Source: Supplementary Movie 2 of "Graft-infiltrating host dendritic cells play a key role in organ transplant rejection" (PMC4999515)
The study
The authors transplant hearts or kidneys between mouse strains and ask what recipient (host) dendritic cells (DCs) that enter the graft do there, using flow cytometry, live imaging and DC depletion.

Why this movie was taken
It is a close view, outside the blood vessel, from live two-photon imaging of a transplanted kidney in an anaesthetised mouse. The F1 donor kidney expresses ovalbumin (OVA). The recipient is a B6 mixed bone marrow chimera with H2-Kb+/+ (GFP) and H2-Kb-/- (YFP) DCs; H2-Kb presents the OVA peptide that OT-I T cells recognise. OT-I effector T cells were given 6 days after transplantation and imaged 1 day later. Printed labels: green, H2-Kb+/+ DC; red, OT-I (CellTracker Red); cyan, blood (Evans Blue). YFP DCs are not labelled in this view. Single panel; stacks about 30 s apart; the clock runs from 0 to about 32 min, beside a colour-coded time bar. The printed scale bar is 5 µm (the caption says 50 µm).

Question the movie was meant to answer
How does an OT-I effector T cell behave relative to host H2-Kb+/+ DCs in the graft over time?

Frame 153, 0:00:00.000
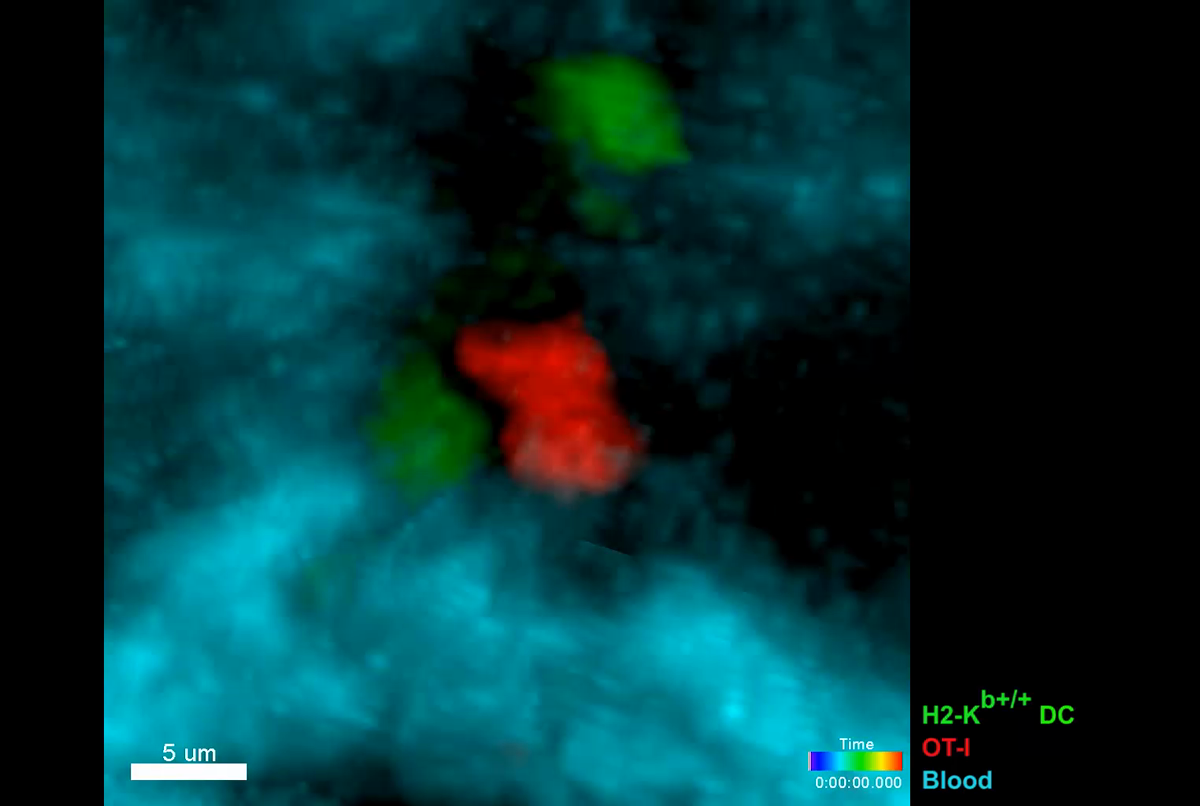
Donor kidney cells make ovalbumin, and host DCs entering from the blood can take it up and display its peptide on H2-Kb. An OT-I effector CD8 T cell that leaves the vessels crawls through the interstitium, testing surfaces with its receptor. In other tissues, recognising peptide–MHC raises calcium, strengthens LFA-1 adhesion and tells the cell to slow or stop, so contact time gives an indirect readout of antigen recognition. The movie asks whether this cell passes the H2-Kb+/+ DCs or stays with them. Graft cells may also present the peptide, if the F1 kidney carries H2-Kb, and the H2-Kb-/- DCs are not shown, so staying in place would not by itself prove DC recognition.

At the start, one OT-I cell lies in a plasma-poor pocket between Evans Blue-filled vessels, consistent with a cell already in the tissue. Its two lobes and narrow waist suggest a motile cell, or one squeezing through a gap, rather than a rounded resting cell. It is about 8 µm long by the printed bar, which fits a lymphocyte; 50 µm would not. One GFP DC lies beside it across a thin dark gap, so they are neighbours without clear contact; a second, brighter DC sits several micrometres away.

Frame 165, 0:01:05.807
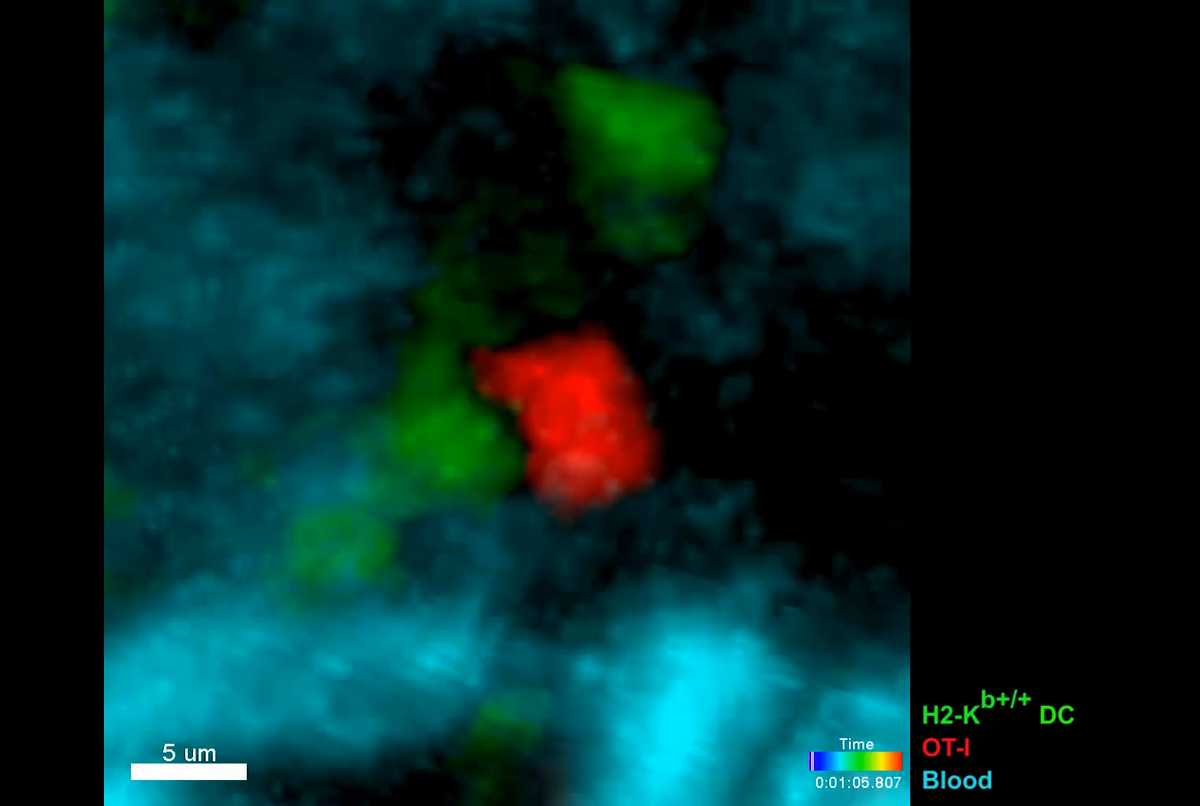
The OT-I cell stays beside its neighbouring H2-Kb+/+ DC and seems to be closing on it, as a T cell sampling peptide–MHC would. The dark gap narrows within about 30 s, and by 1 min the T cell's tapered upper protrusion meets or overlaps the DC edge. The T cell loses its waist on the far side but keeps a hollow facing the DC, so its actin cortex is probably still remodelling as it fits against its neighbour. Both cells and the farther DC shift about 1 µm the same way, which is mostly tissue drift; the T cell itself has barely travelled relative to the DC. Effector T cells in other tissues often crawl several micrometres per minute, so this fits slowing, but one minute cannot separate antigen-driven arrest from a pause or confinement.

The near DC's GFP now extends along the T cell's upper side, and more GFP patches appear near the vessels. These may be DC processes or other DCs, but the vessel pattern changed too, so a shift in depth could have revealed them.

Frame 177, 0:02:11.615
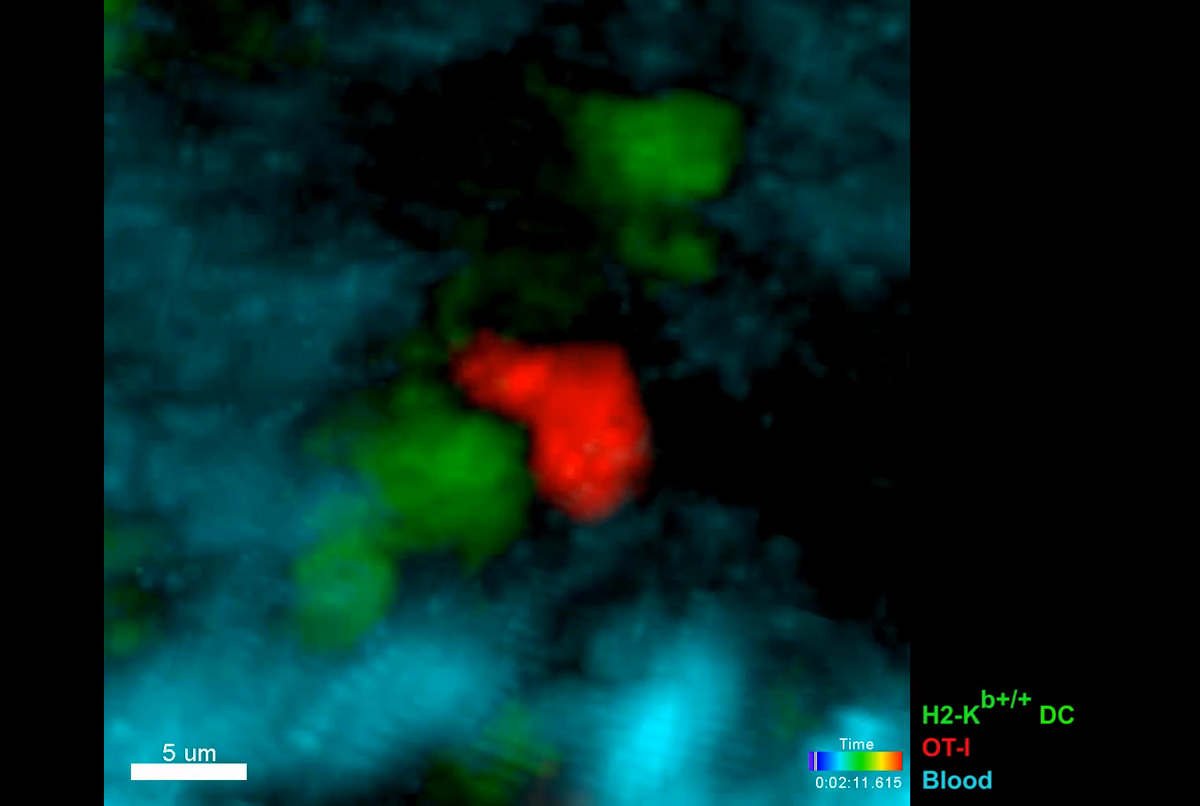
The OT-I cell stays with its H2-Kb+/+ neighbour and reshapes around it instead of crawling past. By about 1:38 its waistless body has become a crescent with a pointed arm. By 2:11 that arm is blunter and about 1 µm longer, reaching over the DC's shoulder while the main body stays alongside. Actin-driven protrusion is probably extending the arm, and LFA-1 binding to DC ICAM-1 could help hold it there. A broader interface would let more T cell receptors sample H2-Kb–OVA, but the movie shows neither a synapse nor signalling, and a narrow dark line still separates parts of the two cells.

The DC's main body looks larger and rounder, while the GFP above it has thinned. It may have drawn in a process, although the altered vessel outlines make a change in depth equally plausible. Two minutes of close association strengthens the case for slowing, but a confined cell crawling on the spot could look similar.

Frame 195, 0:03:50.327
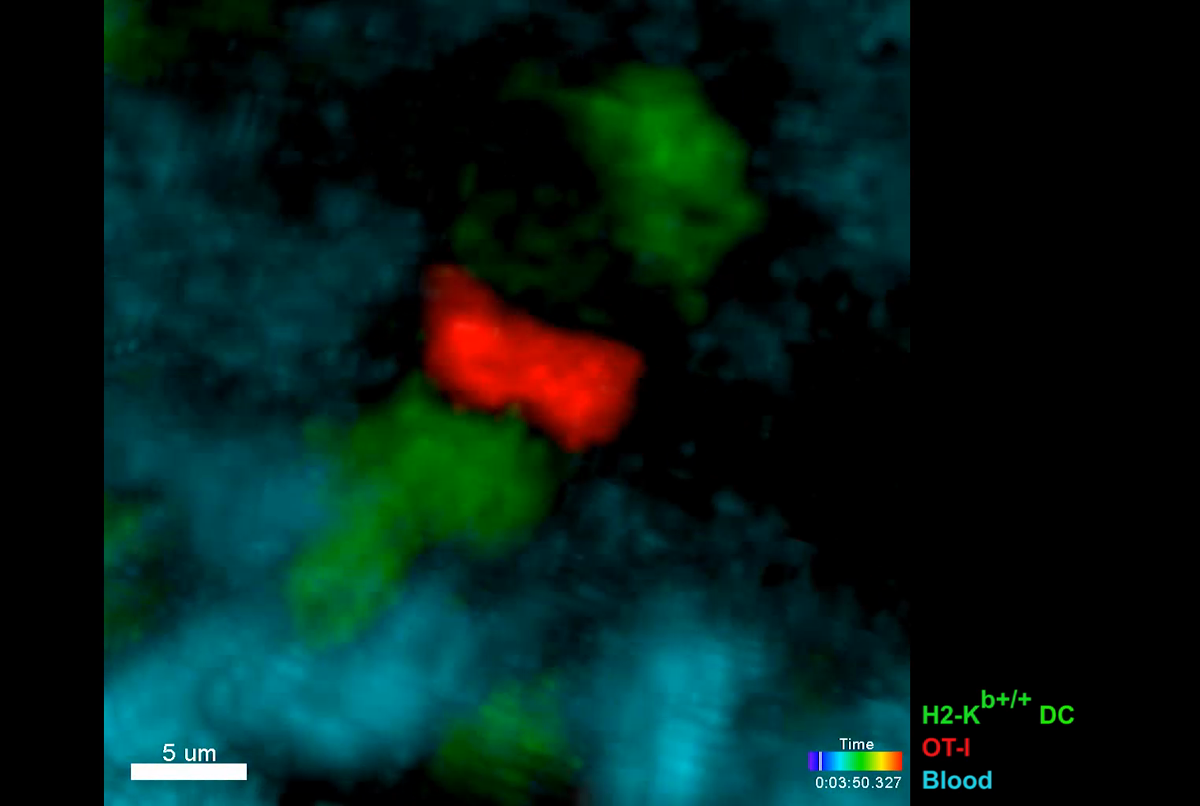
The OT-I cell now crawls over its H2-Kb+/+ neighbour, trading one side of the DC for another without leaving it. Until about 2:44 it mainly squares off. By 3:17 the arm thickens while the lobe beside the DC shortens, and by 3:50 that lobe has drawn back, leaving a bar-shaped cell across the DC's upper end with a pointed tip beyond it. Actin protrusion at the front and myosin-driven contraction behind probably move the cell body into the arm. The arm I read as reaching around the DC now looks more like a leading edge.

The cell's centre moves roughly 3 µm in 1.6 min while the DC's main body stays put, so this is not just tissue drift. That is slow, mobile scanning rather than full arrest. The dark line thins where the two cells now meet, consistent with renewed contact, though signalling remains unseen. The farther DC lengthens toward the pair but stays separate from the T cell.

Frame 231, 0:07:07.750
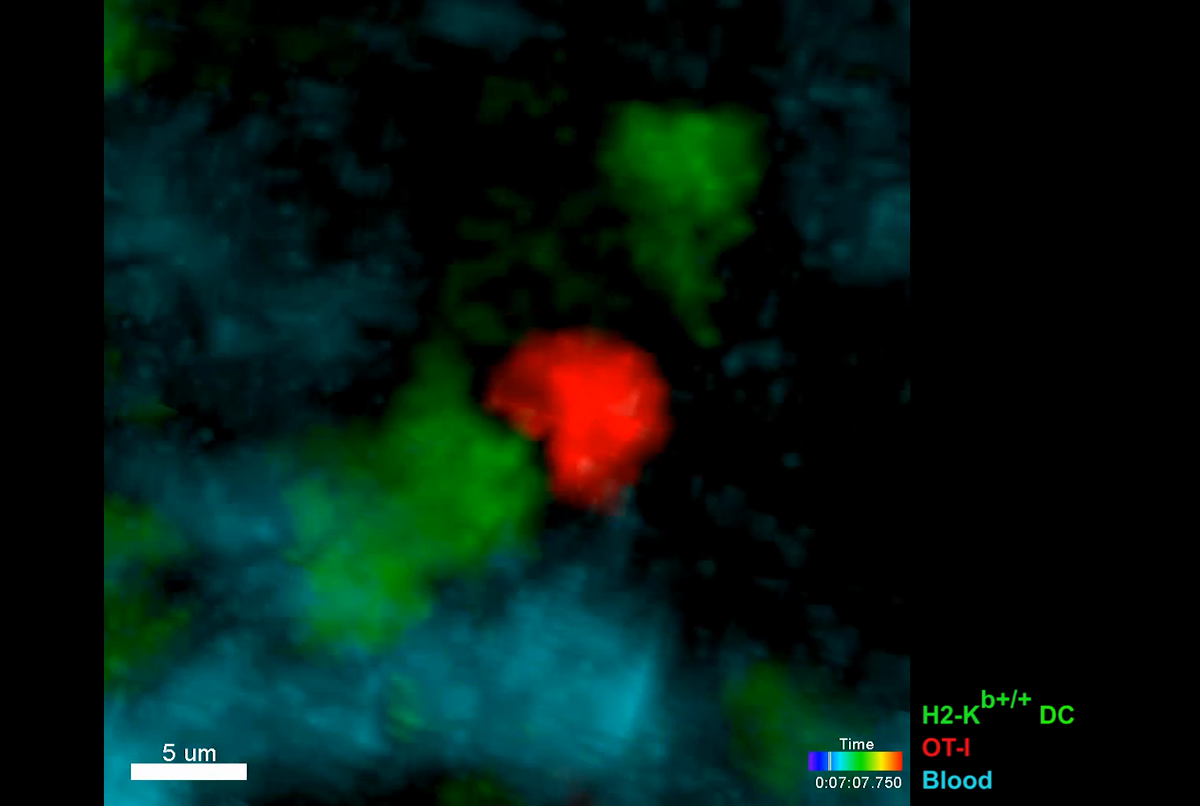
The OT-I cell reverses across its H2-Kb+/+ neighbour, so it is patrolling one DC's surface rather than leaving. From about 4:23 to 5:29 it shortens into a compact body over the DC's upper end, as a cell losing polarity would. By 6:01 a lobe re-extends toward the flank it had left. By 6:34 that lobe bends around the DC, and by 7:07 the cell body has followed, its hollow again facing the DC. The earlier upper tip has withdrawn, so the leading edge I proposed was not sustained.

The cell's centre moves about 3.5 µm in the last 1.1 min while the DC's main body barely shifts. Actin has probably rebuilt a front on the opposite side, with myosin pulling the rear in. Repeated return favours adhesion or antigen-driven retention over chance passage, though confinement remains possible.

GFP now reaches up where the T cell lay: either a new DC process or one uncovered. The farther DC's process points toward the T cell without clear contact.

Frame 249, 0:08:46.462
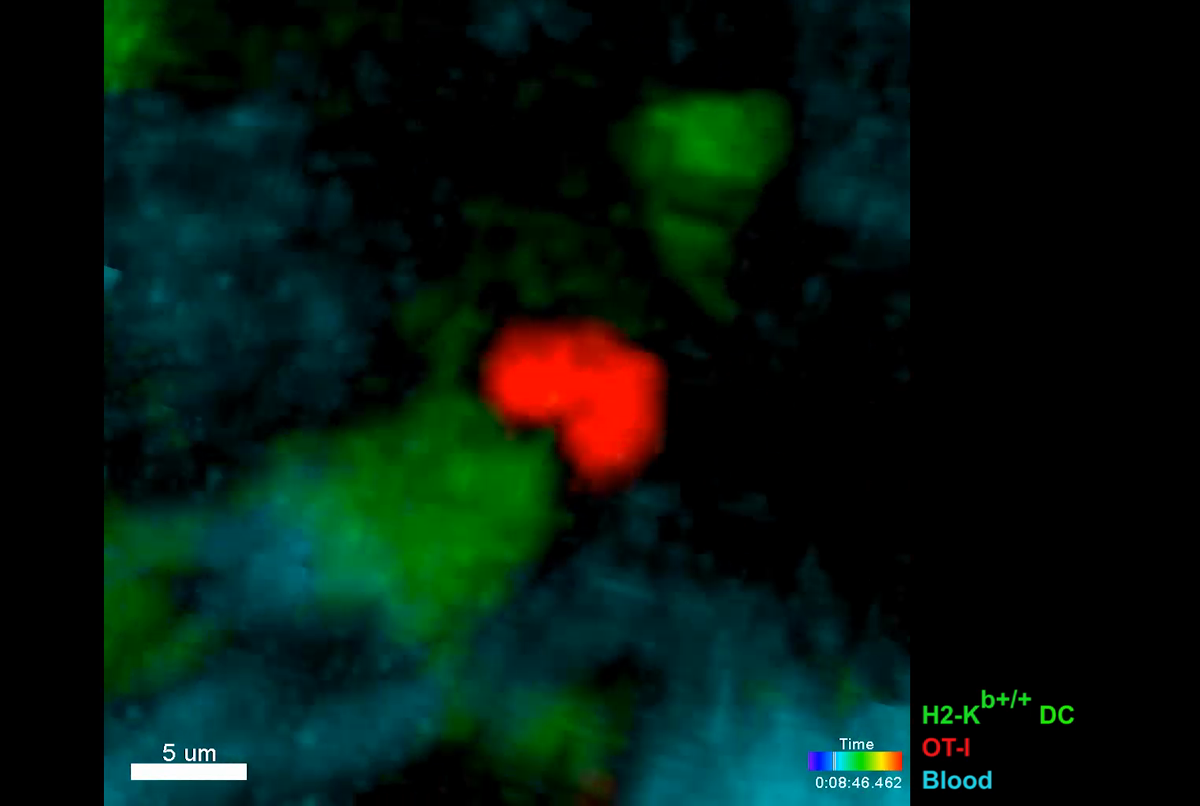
The OT-I cell first settles on the flank of its H2-Kb+/+ DC, then starts back up toward the shoulder. It narrows along the flank by 8:13, its centre creeping about 1 µm further down, with a hooked lobe still over the DC's shoulder. In the next half minute its lower end pulls back about 2 µm, the upper lobe thickens and the centre rises nearly 2 µm, as fast as in the preceding reversal, leaving a bent cell whose hollow faces the DC. It ends about 1 µm from where it was at 7:07, but by going down and up rather than by holding still. Myosin contraction probably withdraws the lower end while actin refills the lobe, with adhesion at the shoulder as a possible anchor. The overlap with DC GFP there at 7:40 fits contact, although projection could produce it.

The near DC looks broader and its upward process fainter, while the vessel pattern also shifts, so depth change could contribute. The farther DC's process ends slightly farther from the T cell, giving no sign of a handover. Nearly nine minutes beside this DC favours retention, but does not identify antigen as the cause.

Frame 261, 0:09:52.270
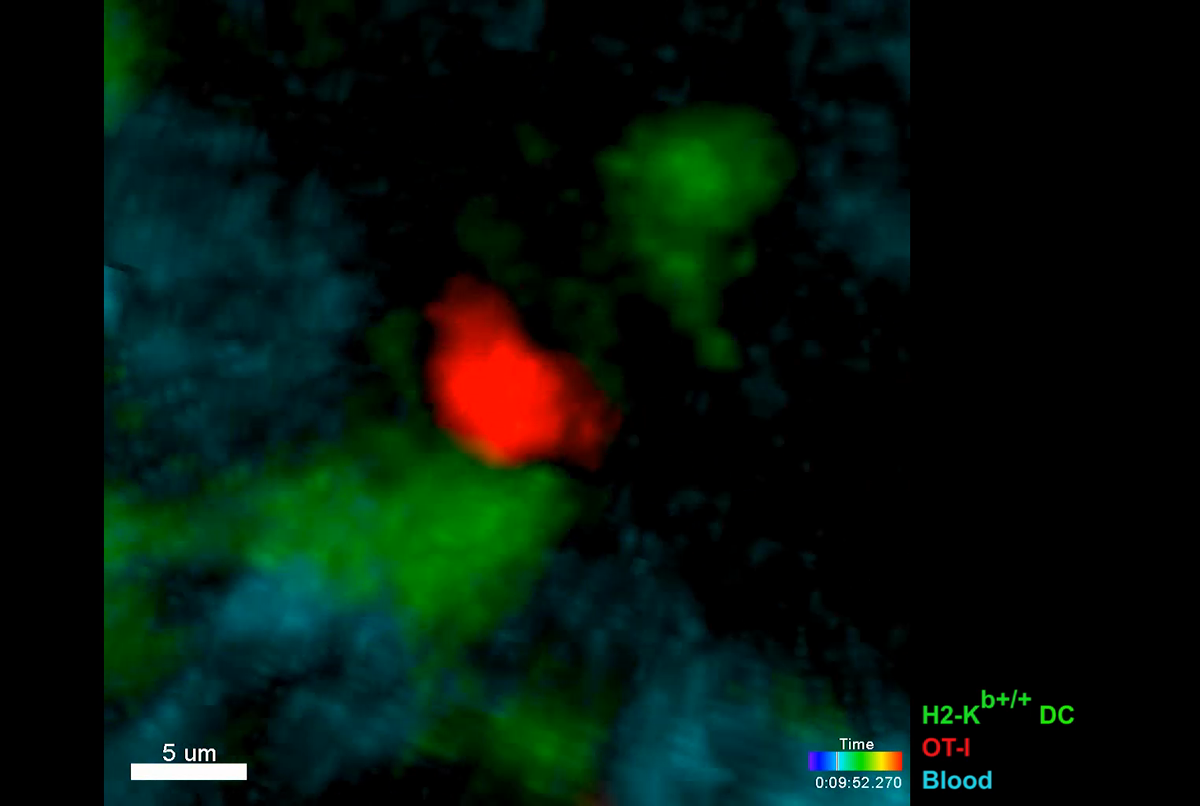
The OT-I cell carries its upward move through, crossing back over the upper end of its H2-Kb+/+ DC. By 9:19 the lobe over the DC's shoulder has pushed out a blunt protrusion pointing away from the DC, while the flank arm has swung up and the hollow has become shallow. By 9:52 most of the cell body has gathered at the shoulder, leaving a thinner, dimmer extension on the flank side, probably a retracting rear, though that part may simply lie deeper.

The T cell shifts about 3.5 µm in 1.1 min relative to the DCs, which drift together by about 1 µm. Myosin probably drives the body into the shoulder lobe. Its hollow is replaced by a broad base on the DC, with slight signal overlap consistent with contact. The farther DC's process lengthens but remains separate. Nearly ten minutes beside this DC, while still motile, looks like retention without stable arrest, as in the mobile contacts called kinapses that effector CD8 T cells also make in infected spleen (PMC3063765); antigen dependence remains untested.

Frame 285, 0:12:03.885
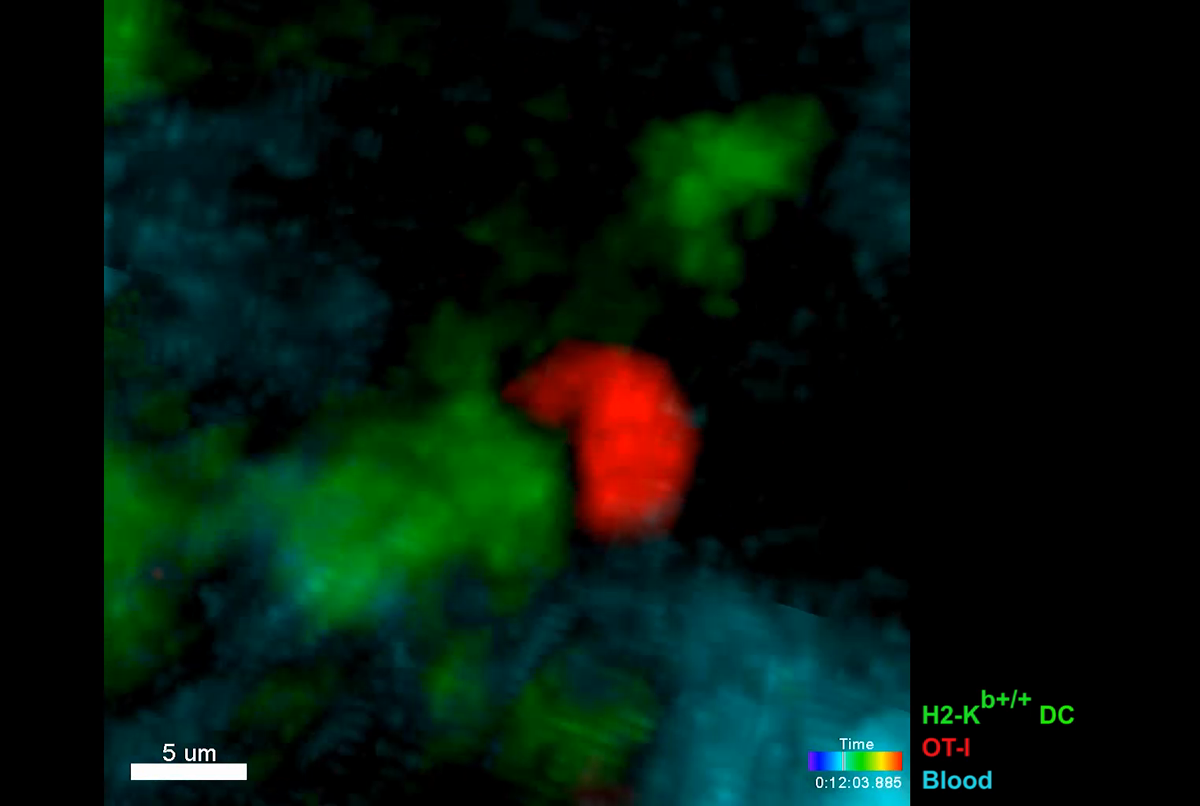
The OT-I cell crosses back to the flank of its H2-Kb+/+ DC, a second clear reversal that strengthens the case for patrolling one DC. Until about 10:58 it stays at the shoulder, drawing in its outward protrusion while the flank extension thickens. By 11:30 that extension has bent down around the DC, and by 12:03 most of the cell body has moved into it, trailing a tapered tail over the shoulder. The extension I called a retracting rear at 9:52 was therefore the start of a new front.

The cell's centre moves roughly 4–5 µm in the last 1.1 min while the DC's main body shifts much less. Actin probably built the front and myosin squeezed the body forward. The tail still touches or overlaps the DC's edge, but a dark gap separates the flank body, so contact may be partial. GFP again appears where the T cell had been, and the farther DC's process shortens, favouring retention without handover, though not proving antigen dependence.

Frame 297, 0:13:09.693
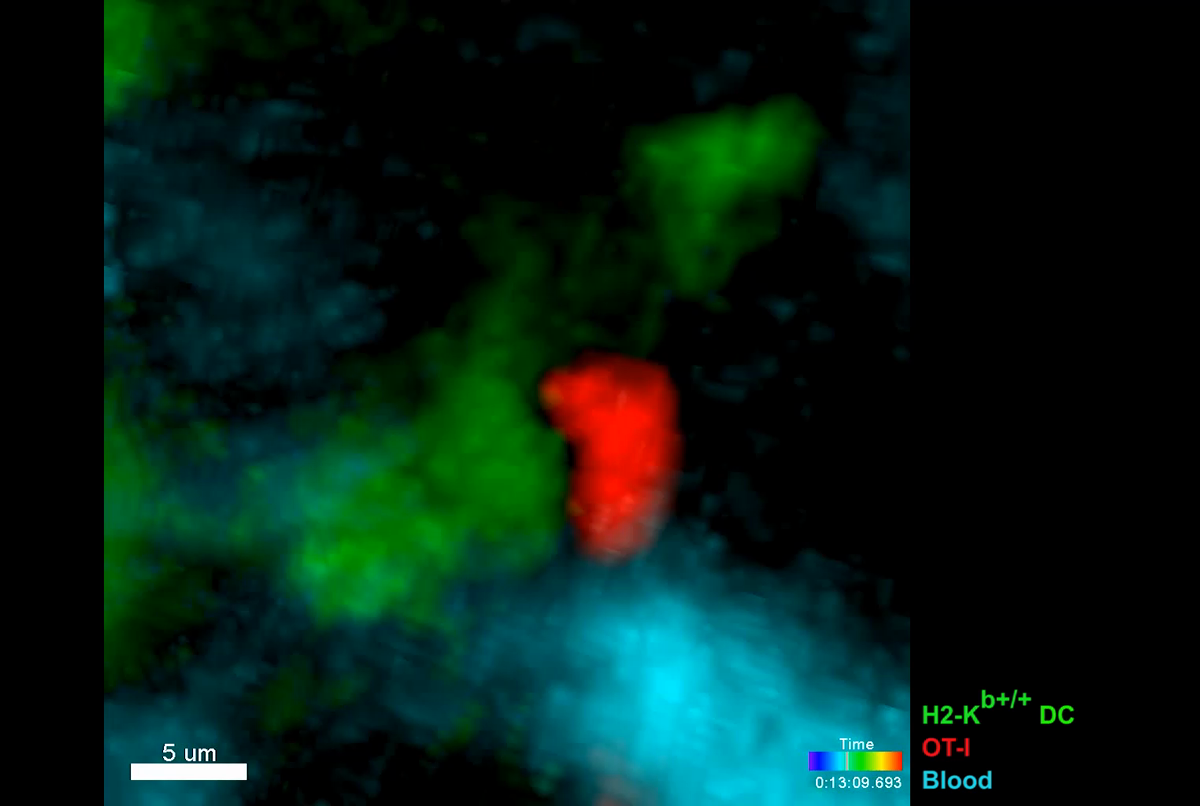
The OT-I cell settles on the flank of its H2-Kb+/+ DC after the crossing, so the fast reversal gives way to another slow phase. By 12:36 its tapered tail has shortened to a blunt lobe at the DC's shoulder, which fits myosin contraction pulling in the rear. By 13:09 the cell is slimmer and lies lengthwise along the DC. Its lower end has advanced about 1 µm, yet its centre moves less than 1 µm in 1.1 min.

A dark line still separates the middle of the two cells, but small spots of GFP overlap appear on the T cell's DC-facing edge, at the shoulder lobe and near the lower end. These may be discrete contacts or DC membrane picked up by the T cell, though projection could also produce them. The near DC's upward GFP strengthens, while brighter plasma and lost GFP near the vessel suggest a depth shift. The farther DC's main process remains separate. Pausing between crossings fits intermittent adhesion, without showing signalling.

